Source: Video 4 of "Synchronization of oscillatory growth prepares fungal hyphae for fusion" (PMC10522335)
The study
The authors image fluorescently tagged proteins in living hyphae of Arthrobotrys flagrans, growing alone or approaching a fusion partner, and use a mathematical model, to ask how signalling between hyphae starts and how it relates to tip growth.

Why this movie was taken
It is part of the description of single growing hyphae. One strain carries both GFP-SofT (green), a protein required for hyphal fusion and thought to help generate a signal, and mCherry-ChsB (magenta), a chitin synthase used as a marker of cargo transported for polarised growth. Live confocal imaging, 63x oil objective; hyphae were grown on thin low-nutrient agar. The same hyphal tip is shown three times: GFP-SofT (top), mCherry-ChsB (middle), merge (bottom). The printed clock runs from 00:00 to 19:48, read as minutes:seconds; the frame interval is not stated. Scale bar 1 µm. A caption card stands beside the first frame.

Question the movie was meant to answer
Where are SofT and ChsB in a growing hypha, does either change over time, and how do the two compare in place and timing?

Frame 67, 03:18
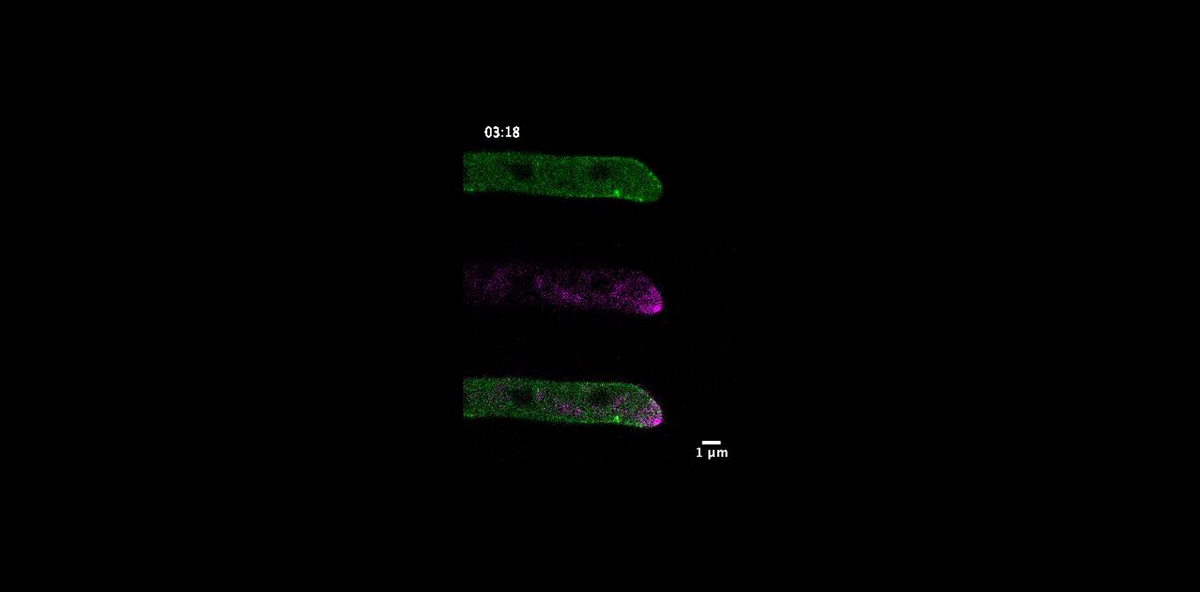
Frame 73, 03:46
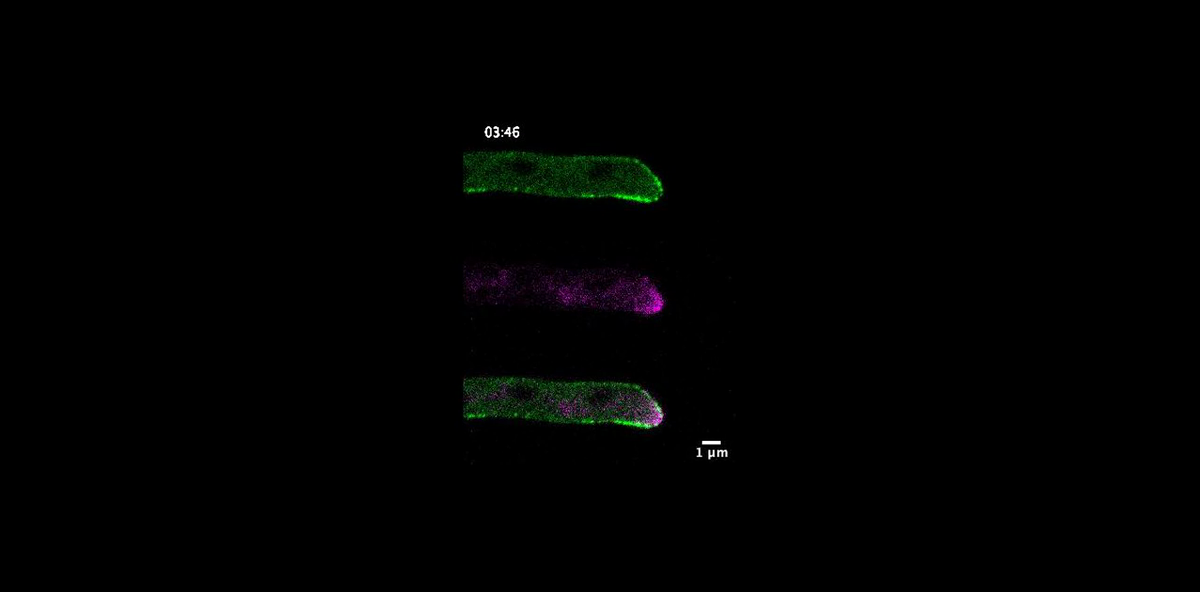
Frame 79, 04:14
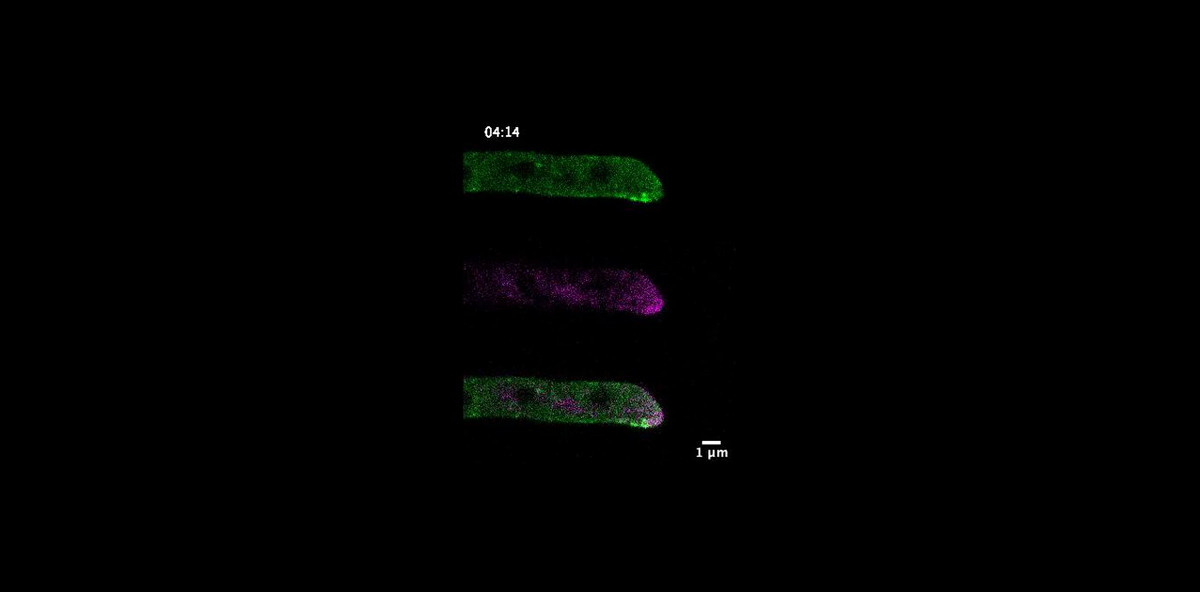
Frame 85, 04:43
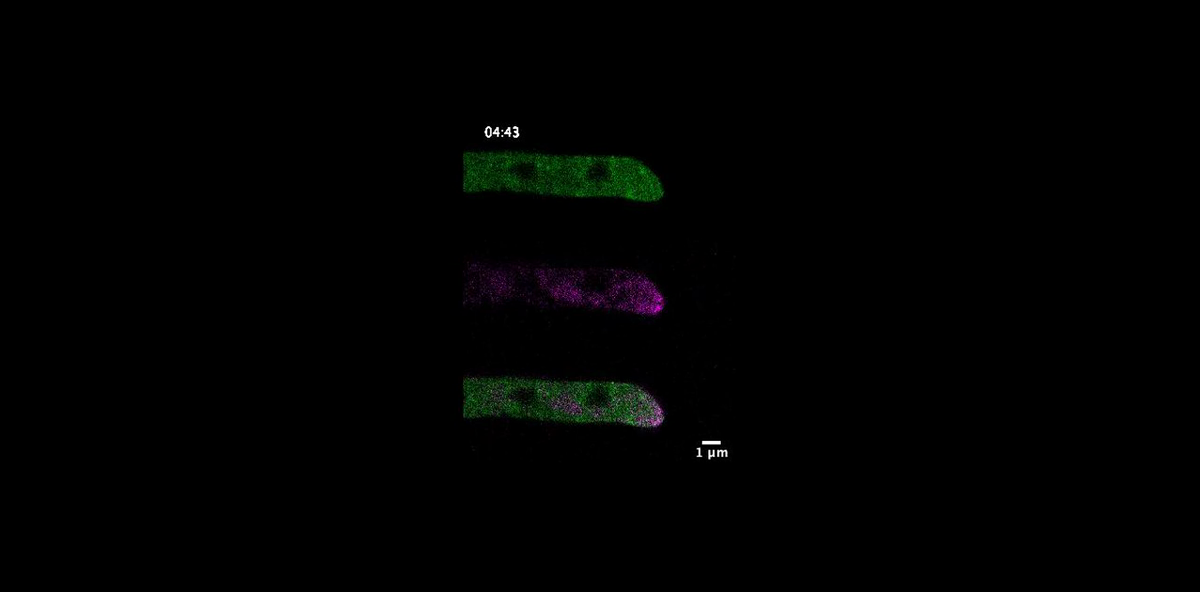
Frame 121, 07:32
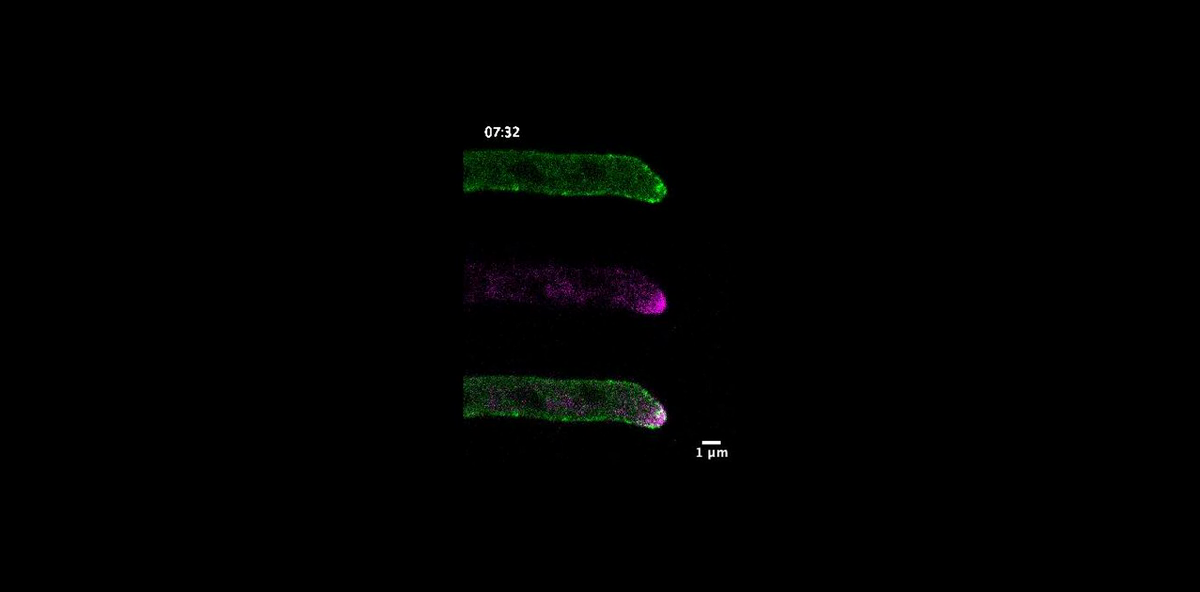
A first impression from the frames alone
Growth cargo usually gathers about one sample before SofT binds, but the order reverses in the last pulse. ChsB gathers at the apex before full SofT recruitment in four cycles (03:18, 06:36–07:04, 10:22–10:50, 14:09–15:05), and usually loosens as SofT leaves. In the last pulse SofT beads the dome at 18:52 while ChsB is still spread, and ChsB is tightest at 19:48 when SofT has mostly gone. Similar periods with a shifting phase suggest two loosely coupled oscillators, or one driver with variable lag, more than strict delivery of SofT by cargo. The lead is about one 28 s sample, so its size is uncertain.

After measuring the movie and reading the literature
Growth cargo's lead over fusion protein is unproven
In the one fungal tip filmed with both labels, a fusion protein pulses at the membrane six times, about every 3.8 minutes, and growth cargo gathers at roughly the same times; neither a steady cargo lead nor the single late reversal (1 of 5 cycles, cut off by the end of the movie) can be told from a shared pulse with noise.

The test this claim most needs, imaging both proteins every few seconds through the whole tip, cannot be run on this movie, and the nearest test I could run came out against it.

A growing hypha brings wall-making cargo to its tip, and this fungus also recruits SofT, a fusion protein, to the tip membrane in pulses. The reader proposed that cargo marked by ChsB gathers about one sample before SofT in four cycles, that the order reverses in the last, and that this suggests two loosely coupled oscillators.

The movie has 43 images, 28.3 s apart, of one hypha. SofT gives six clear pulses 226-255 s apart. ChsB also rises and falls, more broadly, and correlates best with SofT at zero lag.

The lead: ChsB's half-rise is earlier in four of four middle cycles, by 21-64 s, but all four bootstrap ranges include zero and the peaks tie in two of four. SofT's own trace, blurred without any lag, gives 16-33 s. A broad wave starts earlier than a sharp one without preceding it.

The reversal: one of five cycles. SofT peaks at 19:19, and ChsB is highest at 19:48 in seven of seven related measures. But 19:48 is the final image, so ChsB's peak is not seen, and the bootstrap range is -62 to +43 s. A simulated shared pulse with zero lag puts the late ChsB maximum on the final image in 13-51% of runs with 5.8% flicker and 20-44% with the residual noise.

I also saw an extra ChsB rise at 16:58 with SofT at its lowest. It survives pixel noise and mild flicker, but it vanishes from most measures under stricter peak rules and appears in about 9% of runs with residual noise. ChsB's greater irregularity is equally noise-dependent here; it rests on the paper's counts of 50 intervals in seven hyphae, not on this movie.

The paper already reports that the proteins appear together, that ChsB has a wider distribution and shorter periods, and that ChsB oscillates without SofT. Figure 1e shows three time points and no lag; Figure 1 supplement 1 and Figure 4 show no SofT-ChsB timing. Loose coupling is therefore anticipated. Both rhythms depend on calcium, so one driver with variable lag is as good as two oscillators; neither was tested.

This hypha is unusual: its SofT intervals exceed the plotted range, and it grew about 15 px, 0.8 µm, in 20 min. Nothing here should be extended beyond it. What is left as new is an unresolved per-cycle order in one hypha.

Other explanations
1. Loosely locked rhythms with real phase slip, including ChsB firing without SofT (about 20%). FOR: 1 extra rise of 7 ChsB peaks, 1 of 5 reversed cycles, the paper's sofT deletion still oscillates. AGAINST: extra rise depends on peak threshold; reversal truncated by movie end and within noise nulls with flicker or residual noise.
2. Fixed order, cargo first, with a lead of about one sample (about 13%). FOR: half-rise positive in 4 of 4 middle cycles; without the last pulse the correlation leans to ChsB first (0.48 against 0.34 at one sample), though the maximum stays at zero. AGAINST: peaks tie in 2 of 4, all bootstrap ranges include zero, 1 of 5 cycles opposite.
3. Apparent phase shifts from one optical section as the tip bends and narrows (45 to 34 px): not excluded and can coexist with the best explanation. Whole-field totals argue against gross defocus only.
4. GFP bleed-through into mCherry: rejected (<2%), flank r = -0.67 (the sign may be a mask effect).
5. SofT carried on ChsB cargo: untested; no vesicle or block experiment here.

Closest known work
PMC10522335 (source, opened) is the nearest: same hypha, reports coincidence, wider ChsB intervals and ChsB independence from SofT. New beyond it: only per-cycle timing of one hypha, which stays unresolved.
PMC13075794 (Neurospora EOP-1, opened in passages): cell-autonomous EOP-1 oscillation and its timing with SO; no SO-cargo phase in the passages read.
PMC4860496 (A. nidulans actin cables, opened in passages): discusses cycles of Ca2+, actin and synchronised vesicle fusion; no SofT in the passages read.
PMC4238974 (HAM-5): abstract only; MAK-2 and SOFT alternate in fusion pairs. Takeshita 2017 is cited by the source; not found by search, not read.

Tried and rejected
Consistent ChsB lead (lag-zero correlation; broadening null). Late reversal as an established event, and ChsB irregularity from this movie alone (noise nulls; both were stated more strongly in my first draft). Bleed-through (flank correlation negative). Bleaching or gross defocus (totals steady). Stepwise growth locked to SofT: the GFP edge jumps forward and back with SofT brightness while the ChsB edge moves smoothly, suggesting a threshold effect. Video 1 discarded (tracking stuck). A check failed on syntax; a check ran out of memory after Video 3.

